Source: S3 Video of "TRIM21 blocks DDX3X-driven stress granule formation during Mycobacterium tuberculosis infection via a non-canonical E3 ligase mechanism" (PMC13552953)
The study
The authors study the E3 ubiquitin ligase TRIM21 during Mycobacterium tuberculosis infection, and ask whether it has any bearing on the RNA helicase DDX3X and on stress granules. Part of the work uses uninfected human 293T cells expressing tagged proteins.

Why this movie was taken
It is one of a set of fluorescence recovery after photobleaching (FRAP) tests. Live 293T cells express DDX3X-mCherry (red, 561 nm laser) and were also transfected with a TRIM21 plasmid; TRIM21 is not shown in a separate colour here. A companion movie shows DDX3X-mCherry droplets without the TRIM21 plasmid. Single panel, Zeiss confocal, 63x oil objective. In FRAP a defined circular region is bleached with high laser power and then imaged over time at low power. The red circle labelled 1 is presumably that region (not stated). The caption calls the red structures droplets. Frame interval, total duration and scale are not given for this file, and no clock or scale bar is visible in the frames supplied.

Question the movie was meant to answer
How does the DDX3X-mCherry signal in the bleached region behave over time after bleaching when the TRIM21 plasmid is present?

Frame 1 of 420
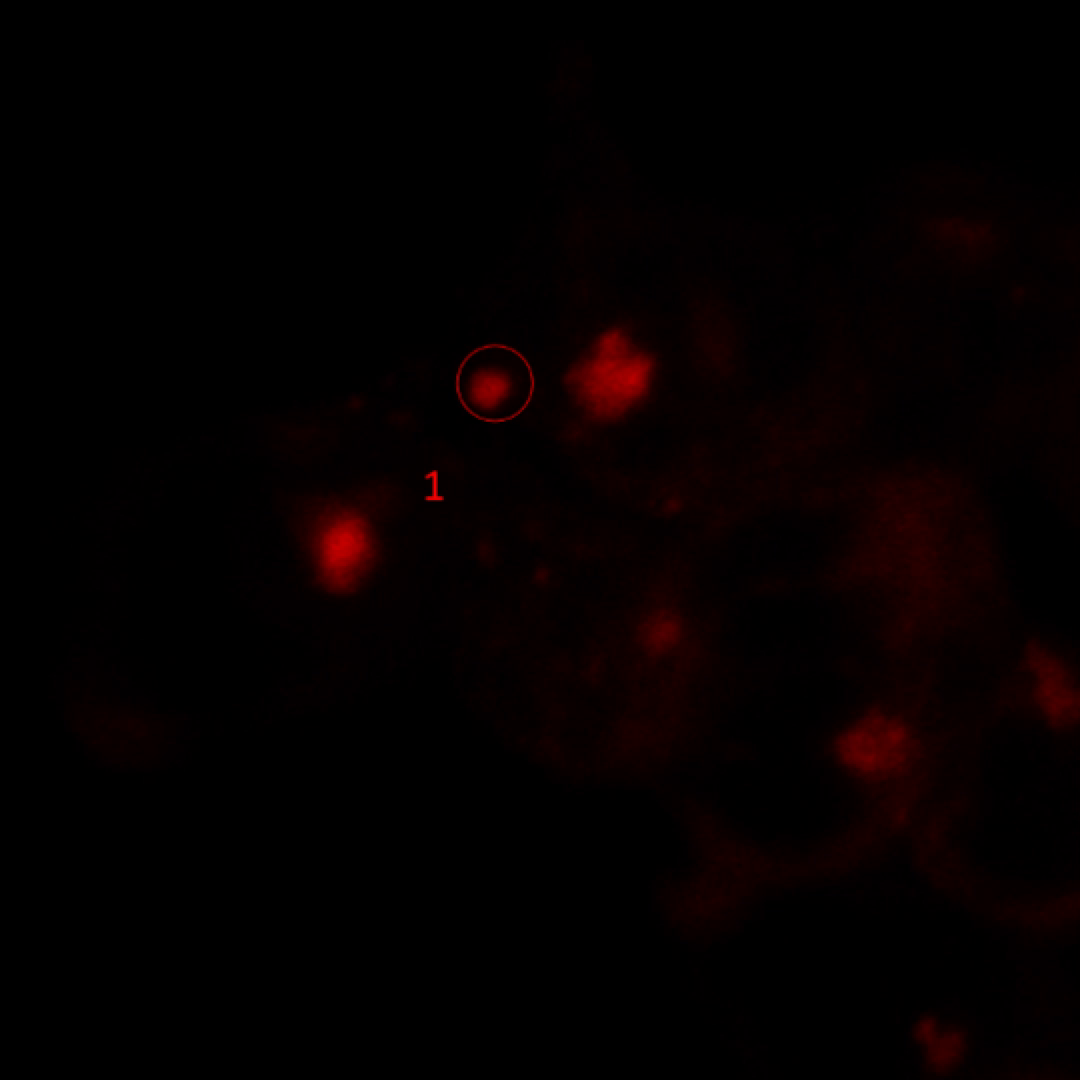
These 293T cells have gathered much of their DDX3X-mCherry into dense cytoplasmic condensates, which stand out against a faint, dilute pool. DDX3X is an ATP-dependent DEAD-box RNA helicase. In other work, its disordered tails and RNA binding drive it to phase-separate and join stress granules, while ATP hydrolysis and RNA release help keep such assemblies dynamic. Without a stress-granule marker, and with DDX3X overexpressed, these bodies cannot be called stress granules from this movie alone.

The condensates vary. The circled one is small, compact and nearly round, as a liquid droplet would be, whereas several larger neighbours are lobed, perhaps clusters of droplets that have not fully fused or more gel-like material. Weak signal also surrounds dark, rounded areas, probably nuclei, which fits a mainly cytoplasmic protein.

The circled droplet is still bright, so it has apparently not been bleached yet. Because the circle encloses all of it, recovery would have to come mainly from unbleached DDX3X entering from the cytoplasm, not from mixing within the droplet. The test is whether DDX3X still exchanges when the ubiquitin ligase TRIM21 is supplied; TRIM21 itself is unseen, so its level in this cell is unknown. The unbleached neighbours serve as references for fading and focus drift.

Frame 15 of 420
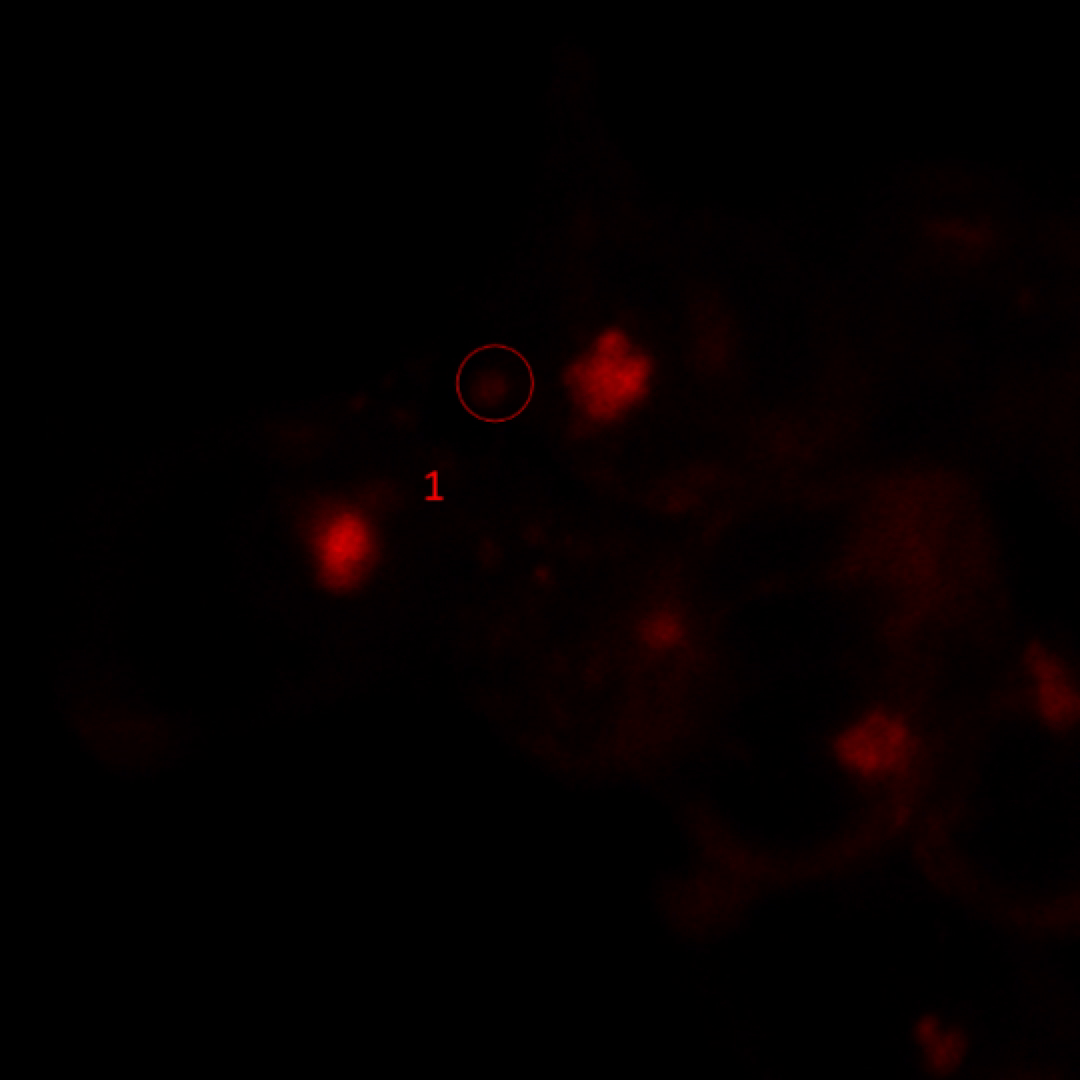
The circled droplet has been bleached: in a single image step, between frames 14 and 15, it lost about 70% of its DDX3X-mCherry signal, after holding steady in the two images before. (Each microscope image fills seven frames of this file, so exchange is sampled only once per seven frames.) That confirms the circle as the bleach region. The laser has destroyed mCherry's fluorescence rather than removed DDX3X, so the droplet is probably still there, packed with helicase that is now dark. Dissolution is unlikely, because the loss is abrupt and confined to the circle, while the large lobed condensate beside it and the other neighbours keep their brightness and shape.

A remnant of a little under a third of the signal persists where the droplet was. It could be mCherry that escaped the bleach, perhaps above or below the focal plane, or the first unbleached DDX3X already arriving; one time point after the bleach cannot separate these. It sets the floor for judging recovery. From here, any return of signal would report dark molecules being replaced by bright ones from the dilute cytoplasmic pool, which is weak around this droplet and could itself limit recovery.

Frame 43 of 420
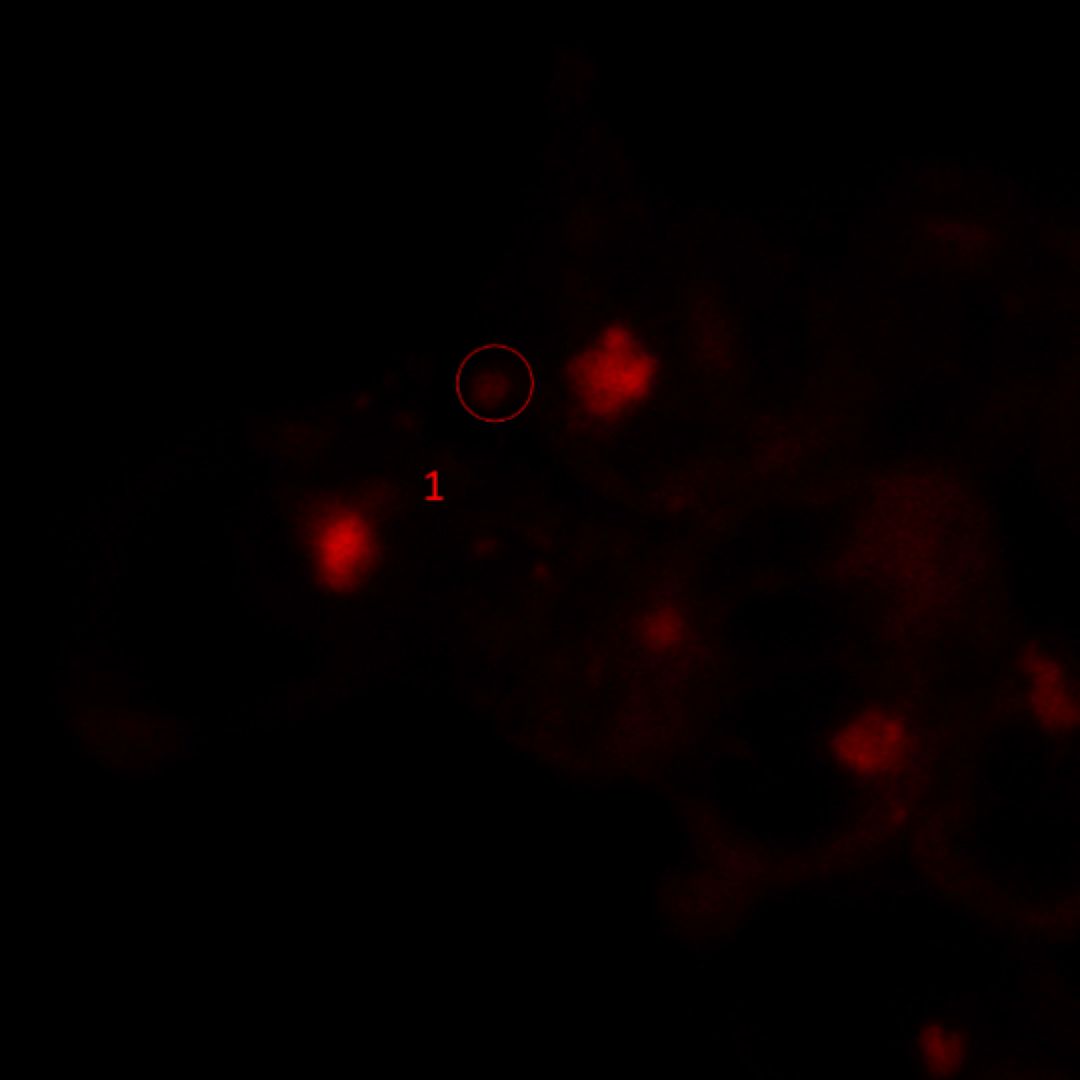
The bleached droplet is taking up bright DDX3X-mCherry, but slowly. Between frames 15 and 43, four images after the first one following the bleach, its signal rises by about a fifth, returning roughly 9% of what the laser removed. The gain is easy to miss by eye in so dim a body, yet it climbs at every image and appears where the droplet is, not in the cytoplasm around it. The droplet keeps its place and outline, which supports a body that survived the bleach full of dark helicase, some of which is now being exchanged.

The neighbouring condensates hold their brightness, so the rise is not a general change in illumination or focus. Some of this early gain could instead be mCherry returning from a reversible dark state, as many fluorescent proteins can after bleaching (PMC4169462). The large condensate beside the circle keeps its lobes instead of rounding up, which fits slow internal rearrangement but does not prove a gel. DDX3X may be held by RNA and protein contacts, or the sparse cytoplasmic pool may supply few bright molecules. None of this can yet be credited to TRIM21.

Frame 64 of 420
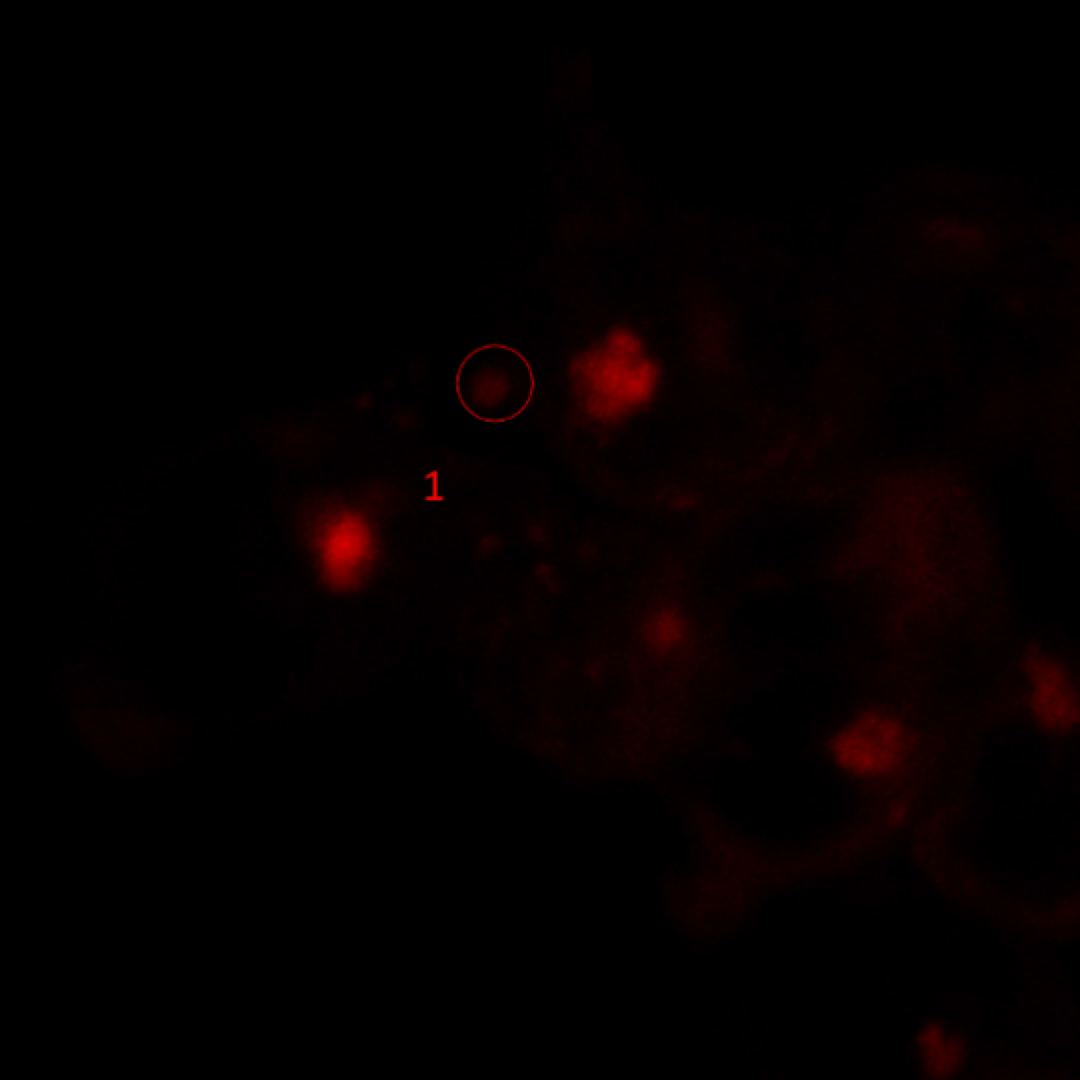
The bleached droplet goes on refilling slowly with bright DDX3X-mCherry. By frame 64, seven images after the first one following the bleach, it has regained about 12% of the lost signal, and each image adds less than the first few did. The neighbours do not brighten with it, so this is probably real exchange. Most of the helicase inside is still dark, either because it leaves slowly or because few bright molecules are available in the surrounding cytoplasm.

The large condensate next to the droplet stays bright and lobed, with only small changes in its edge. A small, distant two-lobed condensate had drawn its lobes together and brightened by frame 43, but its lobes stand apart again by frame 64. Such a quick reversal suggests that it turned or shifted in depth rather than fused. Faint puncta in the nearby cytoplasm shift slightly or become easier to see, which could be small DDX3X assemblies moving or a slight change in focus. TRIM21's contribution still cannot be judged without the companion movie.

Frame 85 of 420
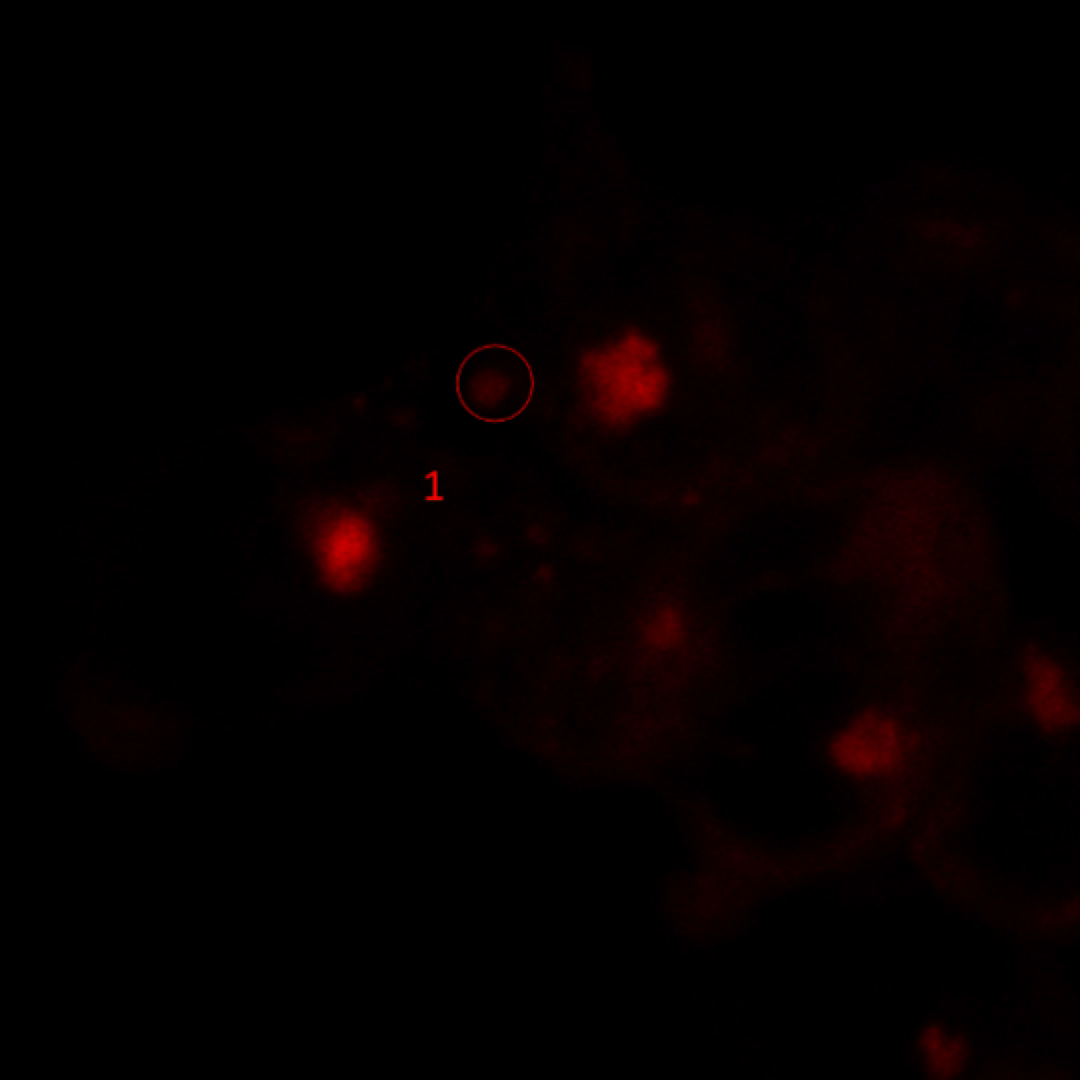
The bleached droplet's uptake of bright DDX3X-mCherry has slowed to a creep: by frame 85, ten images after the first one following the bleach, about 13% of the lost signal is back, only slightly more than at frame 64. The neighbouring condensates have not dimmed noticeably, so fading is unlikely to be masking a faster recovery. Slow exchange or a scarce supply of bright helicase both remain possible.

The large lobed condensate beside it shifts away from the droplet by roughly a tenth of its own width. A small DDX3X punctum near it moves a similar way, while the droplet and the more distant condensates barely move, so this is not stage drift. Probably the cytoplasm around that condensate is shifting, by flow, cytoskeletal pulling or movement of the cell, and carrying both along. The condensate's outline alters slightly but it stays lobed and in one piece, so it moves as a cohesive body without rounding up. Nothing here yet isolates an effect of TRIM21.

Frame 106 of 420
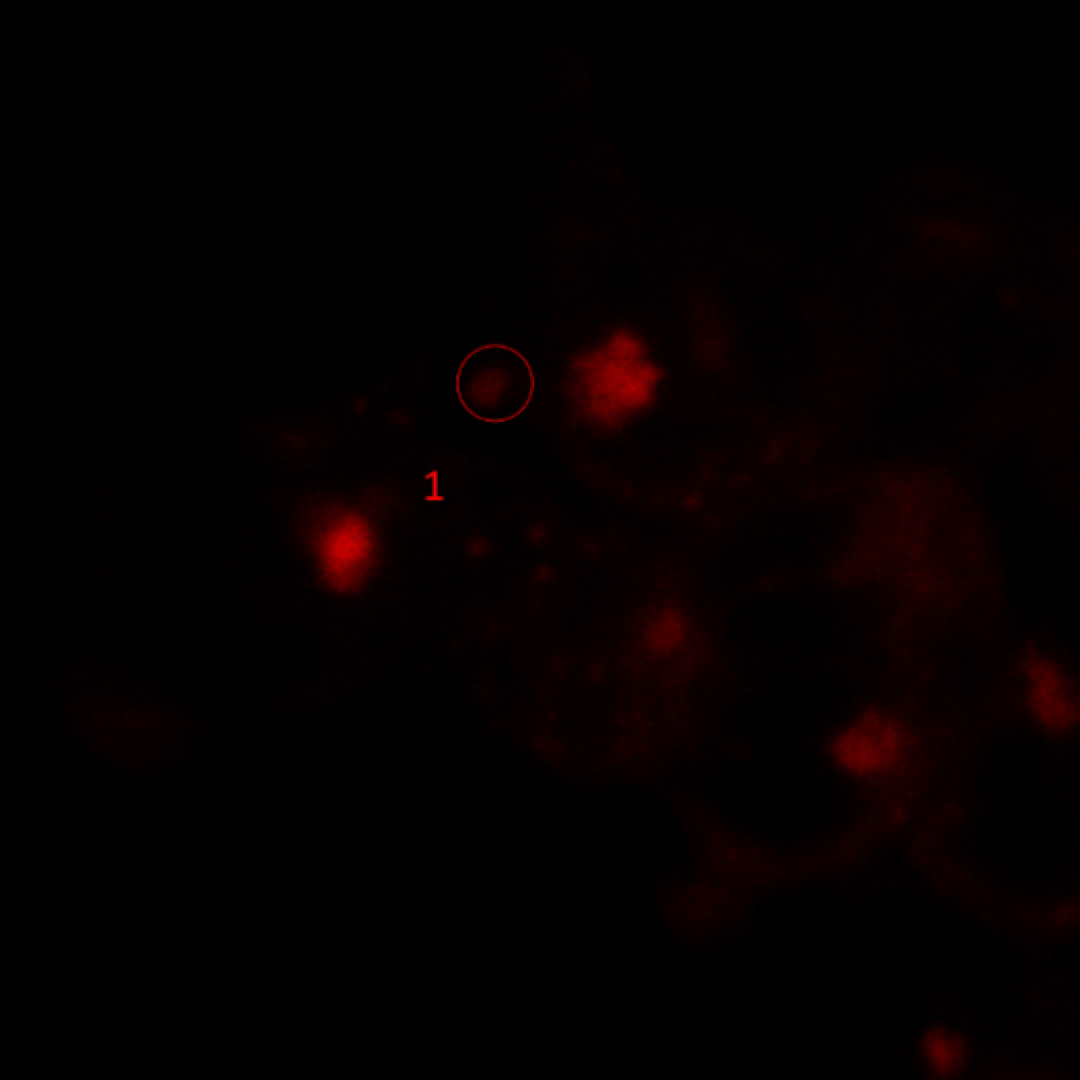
The bleached droplet gains very little more DDX3X-mCherry in this interval and stands at about 14% of the lost signal by frame 106. It stays in place while the neighbouring condensates remain bright. Exchange is evidently slow, either because the helicase is held inside or because bright molecules are scarce nearby.

The large lobed condensate now moves back toward the droplet by about a tenth of its width, mostly in one step at frame 99. This reversal weakens the idea of steady flow or cell migration; the condensate is more likely being jostled, or tethered and pulled intermittently by its surroundings. One small cytoplasmic punctum creeps the same way, but those beside it barely move, so the motion is local. The condensate keeps its lobes through both moves, behaving as a cohesive body.

The small, distant two-lobed condensate changes more. In the step from frame 99 to 106 it draws in by more than a quarter of its area and brightens at its centre, with its total signal little changed. Its lobes could be merging, or stacking in depth as it turns.

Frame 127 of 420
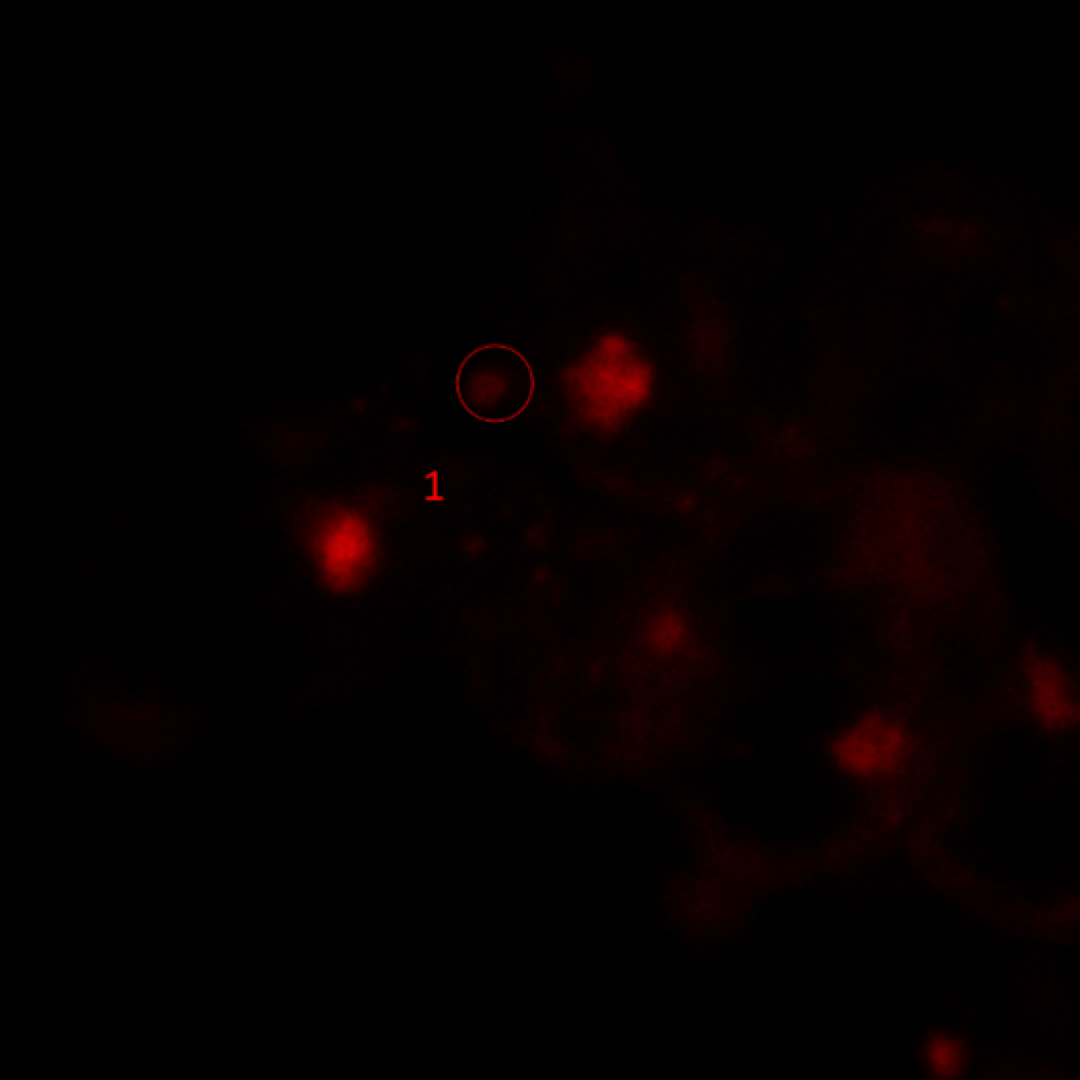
The bleached droplet edges up again to roughly 15% of the lost DDX3X-mCherry signal by frame 127, while the neighbouring condensates hold theirs. Most of its helicase is still dark and probably exchanging slowly, although too few bright molecules in the cytoplasm would give the same result.

The large lobed condensate creeps a little closer to the droplet, by somewhat less than a tenth of its width and gradually this time. Several small DDX3X puncta in the nearby cytoplasm edge the same way by a smaller amount, whereas the bright condensate beyond them stays put and more distant ones do not follow. This shared motion suggests a patch of cytoplasm slowly rearranging, rather than the large condensate being jostled alone. Its lobes persist, and it does not fuse with the droplet.

The small, distant condensate that drew in at frame 106 loses its remaining notch and is now nearly round. Its signal is concentrated rather than lost, which fits lobes relaxing into one droplet, but also a body seen end-on after turning. TRIM21's contribution remains untested here.

